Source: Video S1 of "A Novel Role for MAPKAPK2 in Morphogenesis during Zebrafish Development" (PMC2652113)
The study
The authors study epiboly in zebrafish, the early morphogenetic process in which the blastoderm, which starts at the animal pole, spreads over the yolk cell. They use betty boop (bbp), a mutant from a maternal-effect screen: the phenotype of an embryo depends on its mother's genotype, and embryos from homozygous bbp females are called bbp embryos.

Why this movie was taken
It is part of the basic description of the mutant. Two live embryos are shown side by side, wild type in the left panel and bbp in the right panel. The movie begins at high stage (a blastula stage). It is a greyscale transmitted-light time-lapse; no fluorescent marker is described for it, so grey levels do not report any molecule. For time-lapse, embryos were held in individual chambers in 1% agarose and covered with 3% methylcellulose. The frame interval, total duration and scale are not given, and no clock is visible in the frames supplied.

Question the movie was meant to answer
How do the shape and movements of the blastoderm and yolk cell change over time in each embryo, and do the two embryos differ, and if so when and where?

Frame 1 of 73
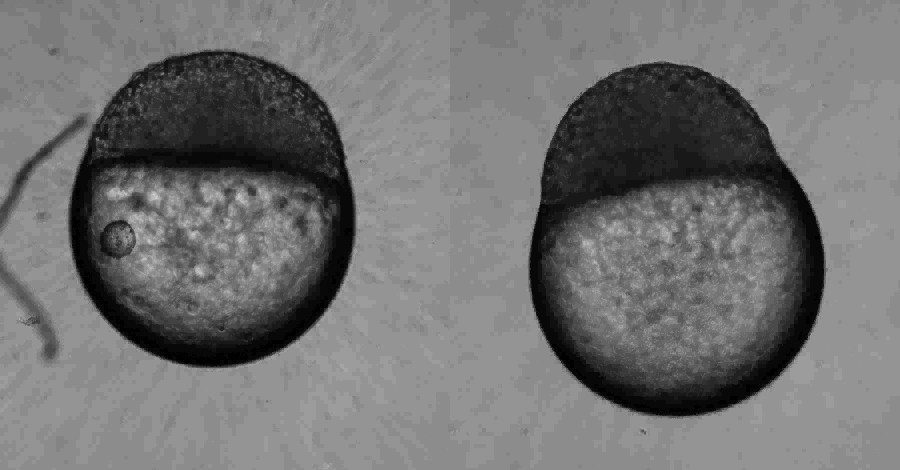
Each embryo is a mound of blastomeres, the blastoderm, sitting at the animal pole of one very large yolk cell. From other work, the blastoderm has an outer epithelium, the enveloping layer (EVL), over loosely packed deep cells. Beneath it, the yolk syncytial layer (YSL) forms when marginal cells release their nuclei into the yolk cell's cytoplasm. In normal epiboly the yolk domes up into the blastoderm, deep cells intercalate radially, and the cap thins and spreads. The EVL margin is attached to the YSL and is drawn vegetally by yolk microtubules and, later, by a contractile actomyosin band, until the yolk is enclosed.

Neither embryo has begun that spread. Both blastoderms are tall, dense caps, opaque because their many cells scatter light, and they meet the paler yolk along a nearly flat floor with no dome, as expected at high stage. The bbp embryo has made a comparable cap and a smooth, intact yolk cell, so its mother's products supported cleavage. Its contour is more notched at the margin and its floor is tilted, which may be only orientation or normal variation. The movie now tests whether loss of maternal bbp function alters the driving forces, the cell attachments or the yolk cell's integrity as epiboly proceeds.

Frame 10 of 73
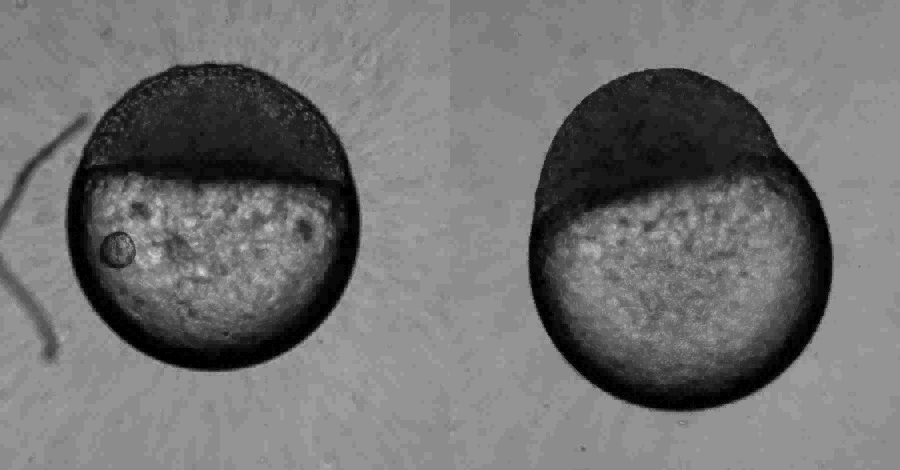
Both embryos are rounding up, the normal high-to-sphere transition that precedes epiboly. The wild-type blastoderm settles lower onto its yolk cell, and the yolk widens slightly, so the shoulder at the margin is smoothed away and the two nearly share one outline. Probably surface tension in the EVL and yolk cortex, with tighter cell packing, pulls the embryo toward a sphere. The cap's cells are also becoming harder to resolve, consistent with continued cleavage into smaller cells.

The bbp embryo also shortens along its animal-vegetal axis and broadens, but less completely: its cap still stands out from the yolk with a notch at the margin. That notch deepens, nearly smooths and returns, so it shows no steady trend; shifting cortical tension or rounds of cell division could explain it. The tilted floor persists.

Neither yolk has domed and neither margin has clearly advanced, so any bbp defect in epiboly has yet to be tested; slower rounding could be simple variation.

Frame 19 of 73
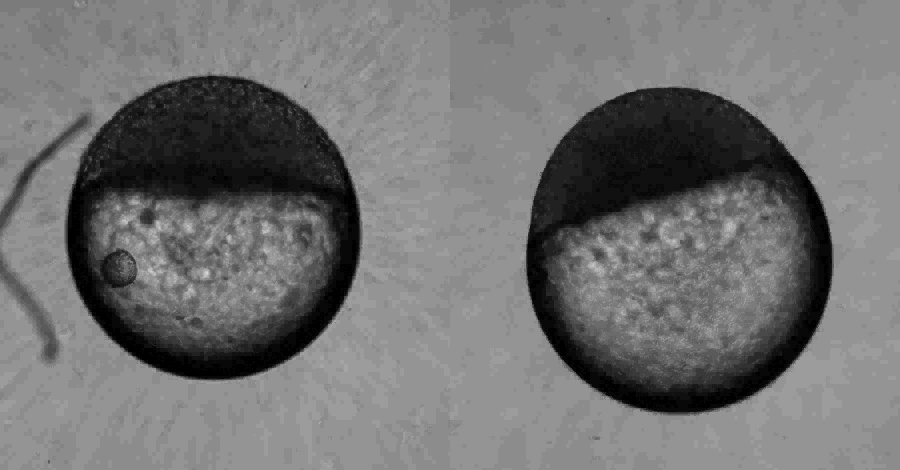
The bbp embryo now completes most of the rounding that wild type finished earlier, but only after a relapse. At about frames 11-13 it lengthens slightly along its animal-vegetal axis, narrows, and notches again at the margin, mainly on one flank and nearly as deeply as at frame 3. By frames 15-16 the notch is gone; the blastoderm then settles onto the yolk cell and the embryo shortens by about 5% over the whole interval. Alternating notching and rounding suggests that tension at the cap-yolk boundary fluctuates. Cell-division rounds, or weak pulses of contraction in the EVL or yolk cortex, could cause this; the movie cannot say which. Either way the bbp blastoderm and yolk cortex can still change shape together, though this does not test the forces of epiboly.

The wild-type embryo is already nearly spherical, holds its proportions and shows no such relapse; its small displacement as a whole is not cell spreading. Its surface cells are harder to resolve, consistent with further cleavage.

Both floors remain nearly straight, without a clear yolk dome, and neither margin has clearly advanced. The tilted bbp floor still could be orientation.

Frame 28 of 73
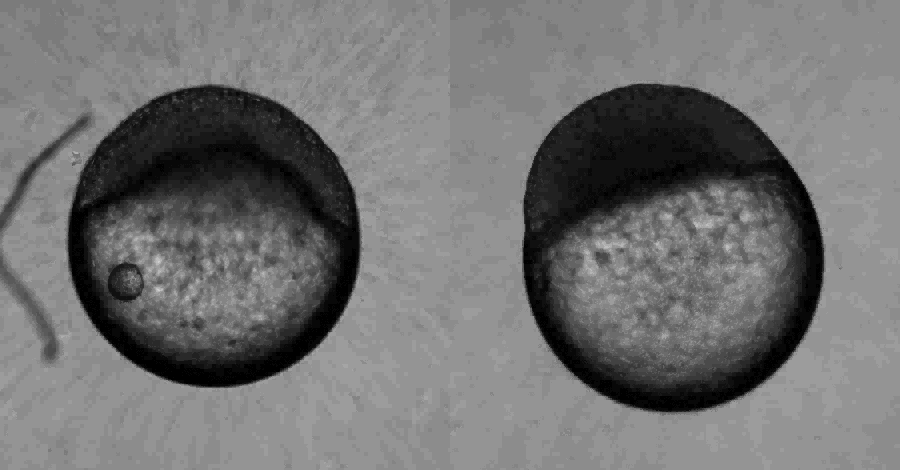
Wild type has now begun epiboly. Its yolk cell domes into the blastoderm, starting with a gentle arch around frames 22-23 and steepening steadily, until the cap is only about three-fifths as thick at the animal pole, while its margin reaches roughly 10 degrees further vegetally on both flanks. The outer outline barely changes, so the embryo is redistributing cells internally. In other work, the EVL lowers its surface tension and actively expands, which starts the spreading and triggers the radial intercalation of deep cells that thins the cap (PMC5364273). Individual deep cells cannot be followed here.

The bbp embryo lags clearly: its cap stays thick and its tilted floor stays nearly straight until about frames 26-28, when it bows slightly, possibly the start of doming. Instead of holding its rounded shape it lengthens by about 2% up to frame 25, with a shoulder on one flank around frames 21-23, then notches sharply on the opposite flank at frames 26-27 and begins to relax by frame 28. Local, fluctuating tension at the margin could explain notches that change flank, and nothing like it appears in wild type. The bbp embryo therefore differs both in late or weak doming and in an unsteady margin; a general developmental delay could explain the first more easily than the second. The yolk cell is intact.

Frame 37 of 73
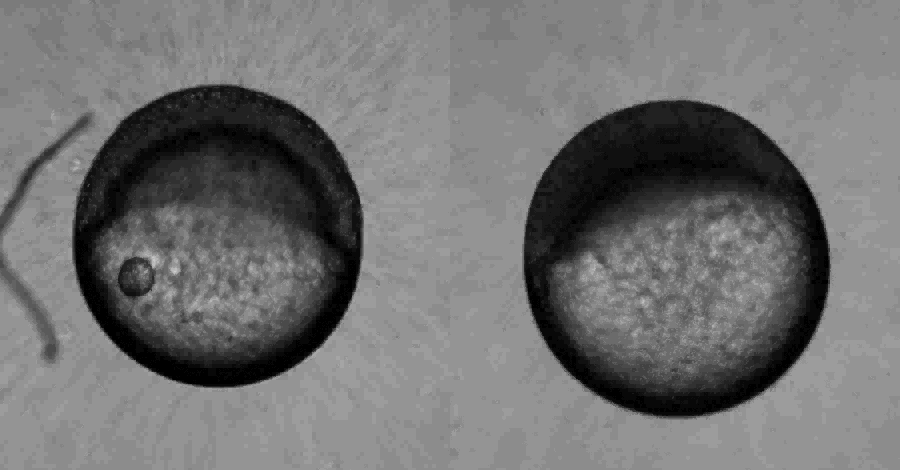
Epiboly is spreading the wild-type blastoderm: the yolk cell pushes higher beneath it and the cap thins by roughly another quarter at the animal pole, becoming a more even shell. Its margin moves about 10 degrees further vegetally on both flanks and now lies at about the embryo's equator, while the overall outline barely changes. Continued radial intercalation of deep cells probably supplies the spread, with the YSL beginning to pull the EVL margin.

The bbp embryo now domes too, so that step is late rather than blocked. Its animal pole first drops and its marginal notch smooths away by about frames 31-34; the floor then arches, clearly by frames 34-37, thinning the cap centrally and leaving thicker flanks. The slight bow at frames 26-28 was therefore probably the start of this. It trails wild type by roughly five to ten frames, with a shallower, still-tilted dome. Its cells can evidently rearrange, and its yolk cell remains intact. Some apparent margin advance may be the cap settling, so later, YSL-driven epiboly is not yet tested.

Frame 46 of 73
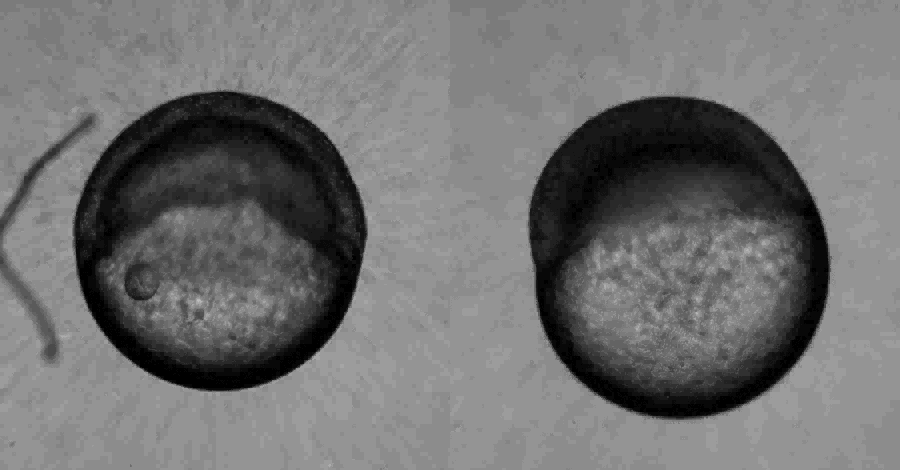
Wild type continues to spread. Its blastoderm thins by about another third at the animal pole into a nearly even shell over a higher yolk dome, and its margin passes slightly beyond the embryo's equator, where one flank bulges slightly. Continued deep-cell intercalation, with YSL pull on the EVL margin, probably drives this. A bulge there could be marginal cells accumulating, as when a germ ring forms, but no ring is resolved.

The bbp embryo is still catching up: its dome deepens, its cap thins centrally, and its margin descends on the lagging flank, so the tilt lessens (a slight roll could contribute). Its margin is still short of the equator on average. From about frame 38 to 45 its outline is as smooth as wild type's, but by frame 46 a slight indentation reappears on one flank, with the cap bulging above and the yolk cell drawn in below. It is shallower than the notches at frames 3, 12 and 26, so it looks like another episode of the same unsteady margin, now during epiboly. Local contraction in the YSL or EVL margin could cause it; weak cap-yolk coupling is an alternative. The yolk cell remains intact.

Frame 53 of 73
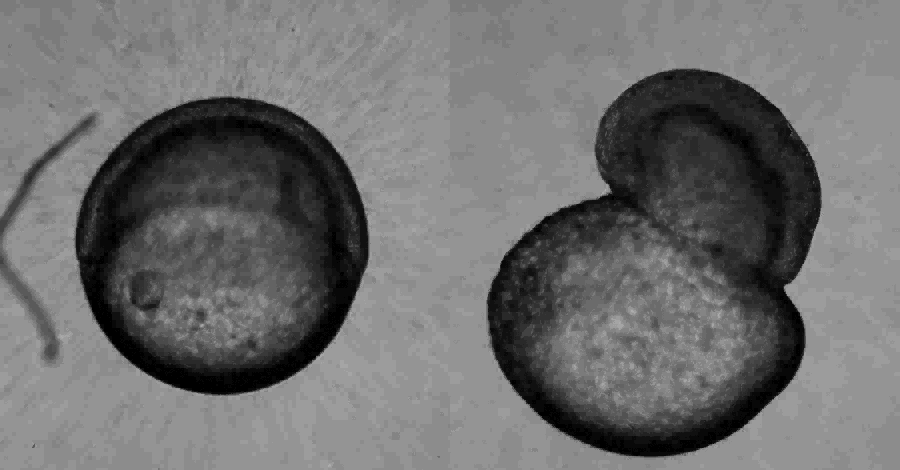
The bbp embryo abruptly constricts around its margin, splitting its single outline into two lobes. The indentation first deepens on one flank at frames 47-48, about as far as its earlier notches, then smooths away by 49-51 while the embryo shifts its shape and the cap-yolk boundary levels. Then, within about one frame, both flanks draw in at that boundary, more deeply on the flank that had just been notched. By frame 53 the neck is about two-thirds of the former width, the blastoderm is squeezed up and tipped over, its shell curling around a pale core that is probably the trapped yolk dome, and the vegetal yolk bulges outward, with coarser, darker texture along one flank.

Narrowing from both sides favours a circumferential contraction, probably of actomyosin in the YSL or EVL margin, over simple cap detachment. In another bbp embryo from this study with labelled YSL nuclei, the internal nuclei crowd together before the outline breaks, which points to the YSL. In other work the YSL band contracts from about 50% epiboly onward, but yolk cells depleted of Rab5ab also constrict near the margin and burst although their contractile power is reduced (PMC8585776), so faulty membrane turnover is an alternative to excess force. The yolk shows no visible leak, so rupture has not evidently caused this.

Wild type changes little, its margin roughly 10 degrees past the equator and unpinched, whereas the bbp margin was still just short of it; bbp's defect is now more than delay.

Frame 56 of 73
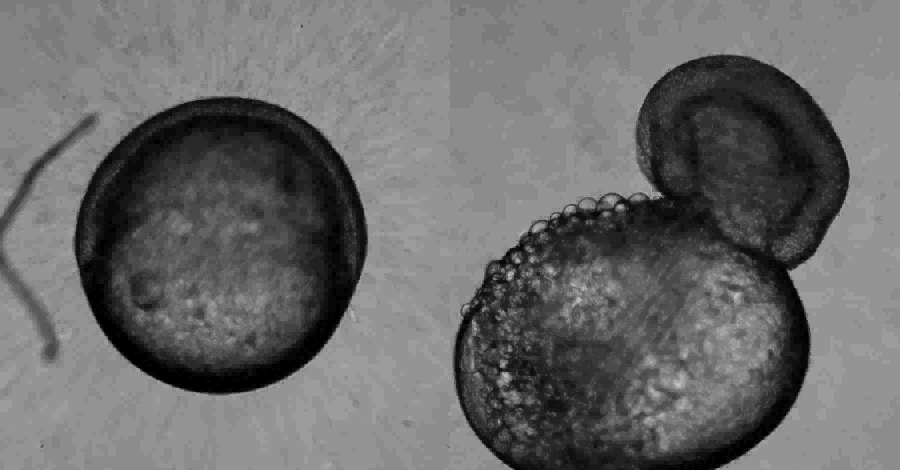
The bbp yolk cell now appears to be failing at its surface, as the marginal constriction continues. The neck narrows by roughly another quarter and the blastoderm curls more tightly around a smaller pale core, so the trapped yolk is probably being squeezed back into the vegetal lobe, which broadens. From frame 54, small beads appear along one flank of that lobe, and by frame 56 they are a row of clear, round protrusions reaching the neck, while darker, coarser texture spreads through the yolk beneath. They could be membrane blebs, where pressure lifts the membrane off the cortex, or yolk globules escaping through a torn membrane. Both fit a yolk cell overloaded by contraction, and lysis looks likely. Because pinching came first, rupture is more plausibly its consequence than its cause. The blastoderm shows no comparable breakdown.

The wild-type margin lies a little past the equator, smooth and without a constriction, with little visible advance over these frames.

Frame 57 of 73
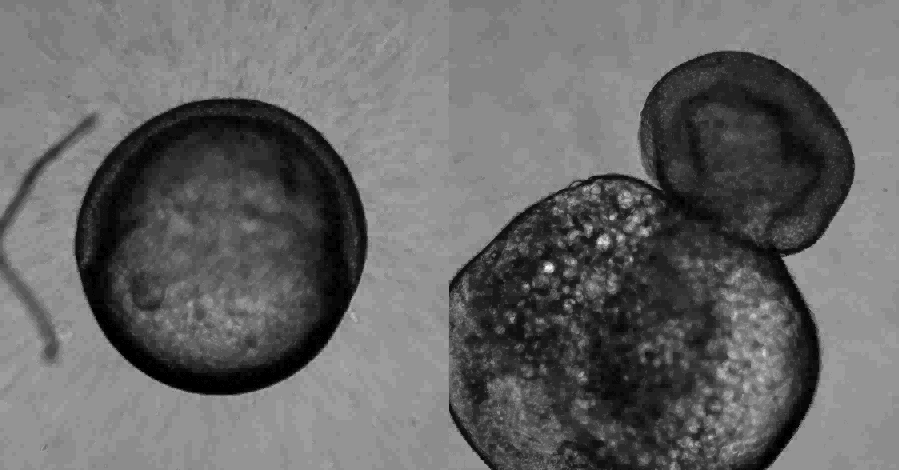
The bbp yolk cell is losing its internal organisation, and lysis is probably under way. Within one frame the vegetal lobe widens past the edge of its panel and bulges beside the neck. Its fairly even yolk breaks up into coarse, bright globules separated by dark patches, furthest advanced beneath the flank that carried the beads. The bead row has almost gone, leaving a smooth contour with a few flattened remnants. Escaped yolk globules should have stayed outside, so membrane blebs that merged or were filled from below now seem likelier. Failure of the actin-rich cortex would let the yolk spread and its compartments mix. No yolk stream is visible, so an open tear is unproven.

The neck narrows only slightly, so yolk breakdown now outpaces constriction. The blastoderm rounds further around a smaller, more angular core and stays coherent, suggesting that the yolk cell fails first.

Wild type is essentially unchanged.

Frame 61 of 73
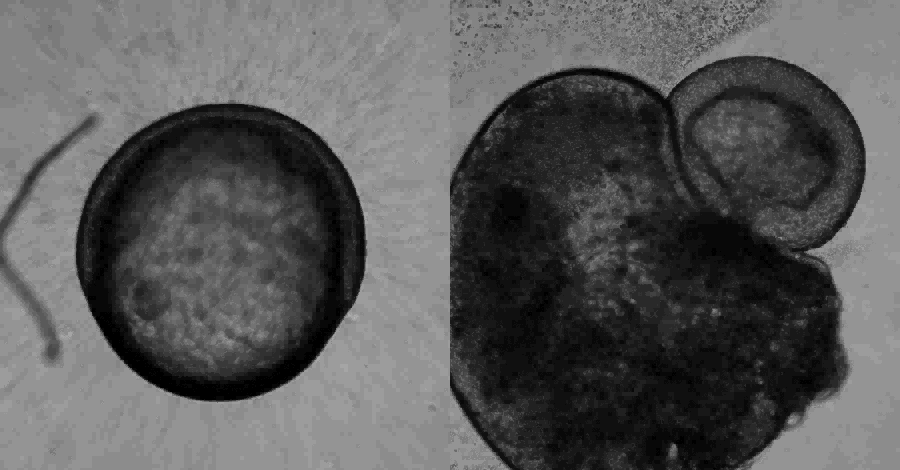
The bbp yolk cell has now probably lysed. Within one frame a bulge of finer, paler material swells beside the neck, on the flank that carried the beads, then grows until it presses against the blastoderm. A granular cloud appears faintly outside the embryo in frame 58 and spreads from near the cleft through frame 61, probably yolk leaking out. This supplies the evidence for a breach that I lacked at frame 57. By frames 60-61 the opposite flank also turns ragged and protrudes, suggesting a second failure. The bright globules vanish as the yolk darkens, plausibly because yolk proteins precipitate once mixed with medium or cytoplasm.

The blastoderm stays coherent. Its enclosed core becomes rounder and slightly larger, so it is no longer being squeezed smaller; the load may have dropped once the yolk cell failed.

The wild-type yolk stays intact. Its margin edges slightly vegetally, with a small step on both flanks but no comparable constriction.

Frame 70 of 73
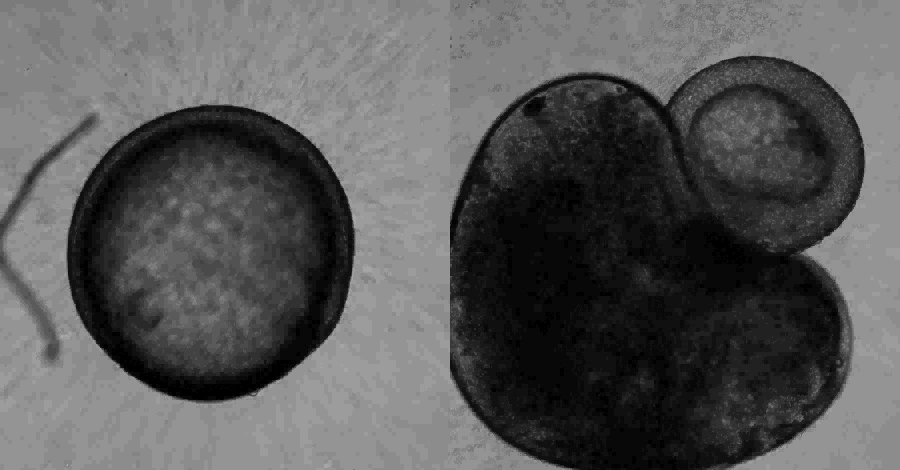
The bbp yolk cell is in the aftermath of lysis: violent shape change gives way to settling. Its yolk darkens a little further and loses most of its remaining bright globules, consistent with continued mixing and precipitation. The ragged flank swells and rounds by about frames 64-65 into a smooth lobe, with a thin clear layer between dark yolk and outer contour. That layer may be lifted membrane or fluid beneath a residual cortex. My suggested second failure there now looks weaker, since a bulging but still bounded surface fits better. The granular cloud thins, so leakage has probably slowed and earlier material dispersed.

The bbp blastoderm stays a coherent ball at almost constant size; its shell closes around the side of the core that faced the yolk, and the core's outline smooths. Its cells therefore outlast the yolk cell, but with that substrate gone they spread no further over it.

Wild type shows what bbp has lost: its epiboly speeds up past the equator. The margin descends on both flanks at once, from roughly 15-20 to more than 30 degrees beyond the equator, so the blastoderm covers about three-quarters of the animal-vegetal axis. A sideways roll would move the two flanks in opposite senses, so this is real spreading, probably drawn by YSL contraction, with the yolk intact and only a shallow step ahead of the margin.

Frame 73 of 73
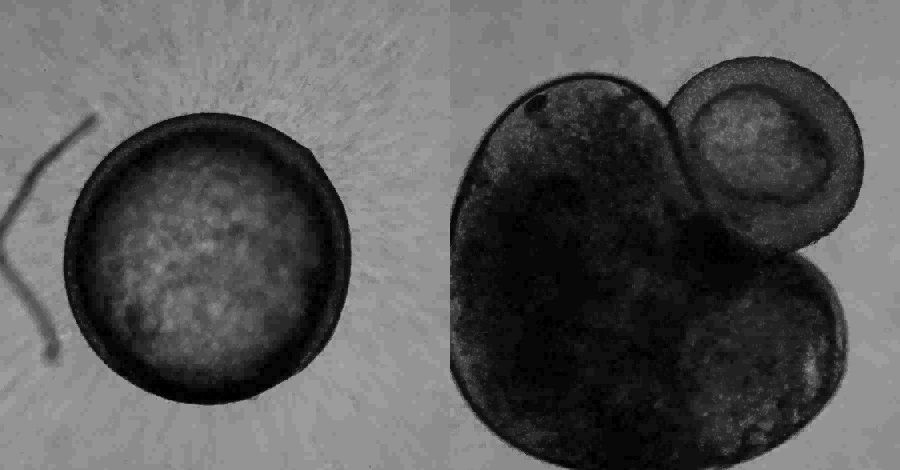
The bbp embryo has reached a nearly static endpoint. Its lysed yolk holds its bulging shape, while the formerly ragged lobe beside the neck draws in very slightly, its clear peripheral layer thins and its contents turn a little paler. The remaining granular cloud fades, so leakage has probably almost stopped. The blastoderm keeps its coherent, ball-like shape around the pale core and does not spread; its integrity does not prove that every cell is alive.

The wild-type embryo is still in active epiboly with an intact, unpinched yolk cell. Its margin descends roughly another 15 degrees on both flanks, so the blastoderm now covers about 85% of the animal-vegetal axis. The thin edge is faint, and the embryo also drifts, perhaps tilting by a few degrees, but neither would lower both flanks this far. A small angular facet appears on one upper flank only in the last frame, too briefly to interpret.

Overall, bbp has an unsteady, repeatedly notching margin, domes late, then constricts at the margin just short of the equator, before yolk lysis. That order favours faulty or excessive marginal contraction, probably actomyosin-driven, though this unlabelled movie cannot identify the molecule or the layer responsible.

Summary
Epiboly depends on a blastoderm that can thin and spread, and on a yolk cell that supports and pulls its margin without failing. Both embryos begin as tall caps on flat-floored yolk cells (frame 1) and round up. Wild-type yolk domes from about frames 22-23; its blastoderm becomes a thin shell whose margin reaches the equator by about frame 37, lies roughly 10 degrees past it at frame 53, and then moves faster on both flanks, to about three-quarters of the animal-vegetal axis at frame 70 and about 85% at frame 73. EVL expansion and radial intercalation, then YSL pull on the EVL margin, probably drive this spread.

The bbp embryo rounds unsteadily: its margin notches and relaxes around frames 3, 12, 26 and 47, while wild type stays smooth. It domes late, clearly by frames 34-37, but does spread. The margin then constricts abruptly at frames 52-53, while still just short of the equator. The yolk surface beads from frame 54, its interior disorganises at frame 57, and material probably leaks from frames 58-59. By frame 73 the darkened yolk is nearly static beside a coherent, ball-like blastoderm.

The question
The embryos clearly differ, in margin stability, in timing and then in kind. The bbp margin repeatedly indents and the embryo lengthens and shortens before epiboly; bbp then domes roughly five to ten frames late (compare frame 28), a modest delay that could be normal variation. The decisive difference arises at the blastoderm-yolk boundary: bbp pinches into two lobes by frame 53, whereas wild type stays unpinched and carries its margin far past the equator. Yolk breakdown follows (frames 54-61), and bbp epiboly stops.

The movie answers the descriptive question clearly for this pair. It answers the cause only partly: the order favours constriction over rupture as the first event, but no force, molecule or responsible layer is visible. Another bbp embryo from the study, with labelled YSL nuclei, shows those nuclei crowding together before its outline breaks, which points to the YSL. One embryo here cannot show how consistent the timing is.

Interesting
1. The bbp margin indents and relaxes at least four times (frames 3, 12, 26 and 47) before its final constriction, on either flank, and wild type does not. These could be contractile pulses, the last of which runs away; the early ones could instead follow rounds of cell division. The study's calcium movie is described as showing calcium sparks that rise together with shimmying movements in bbp. Confidence is high for the indentations, low for their cause. Image myosin and calcium reporters in the YSL and EVL with division markers, and test whether myosin inhibition or YSL-targeted rescue prevents pinching.

2. The bbp yolk surface beads before its interior disorganises (frames 54-57). Pressure may detach membrane from cortex, making blebs that precede lysis. Yolk cells depleted of Rab5ab also constrict near the margin and burst (PMC8585776), so faulty membrane removal is an alternative to excess force. Confidence is moderate for the sequence, low to moderate for blebs. Label membrane and actin together, measure yolk membrane uptake, and compare with wild-type yolk cells compressed mechanically.

3. The bbp blastoderm closes around a pale core and holds together after yolk failure (frames 57-73). Its cell attachments may survive, so the primary fault may lie in marginal force control. Confidence is high for coherence, low for that inference. Label yolk to identify the core, use viability and junction markers, and transplant cells between wild-type and bbp embryos.

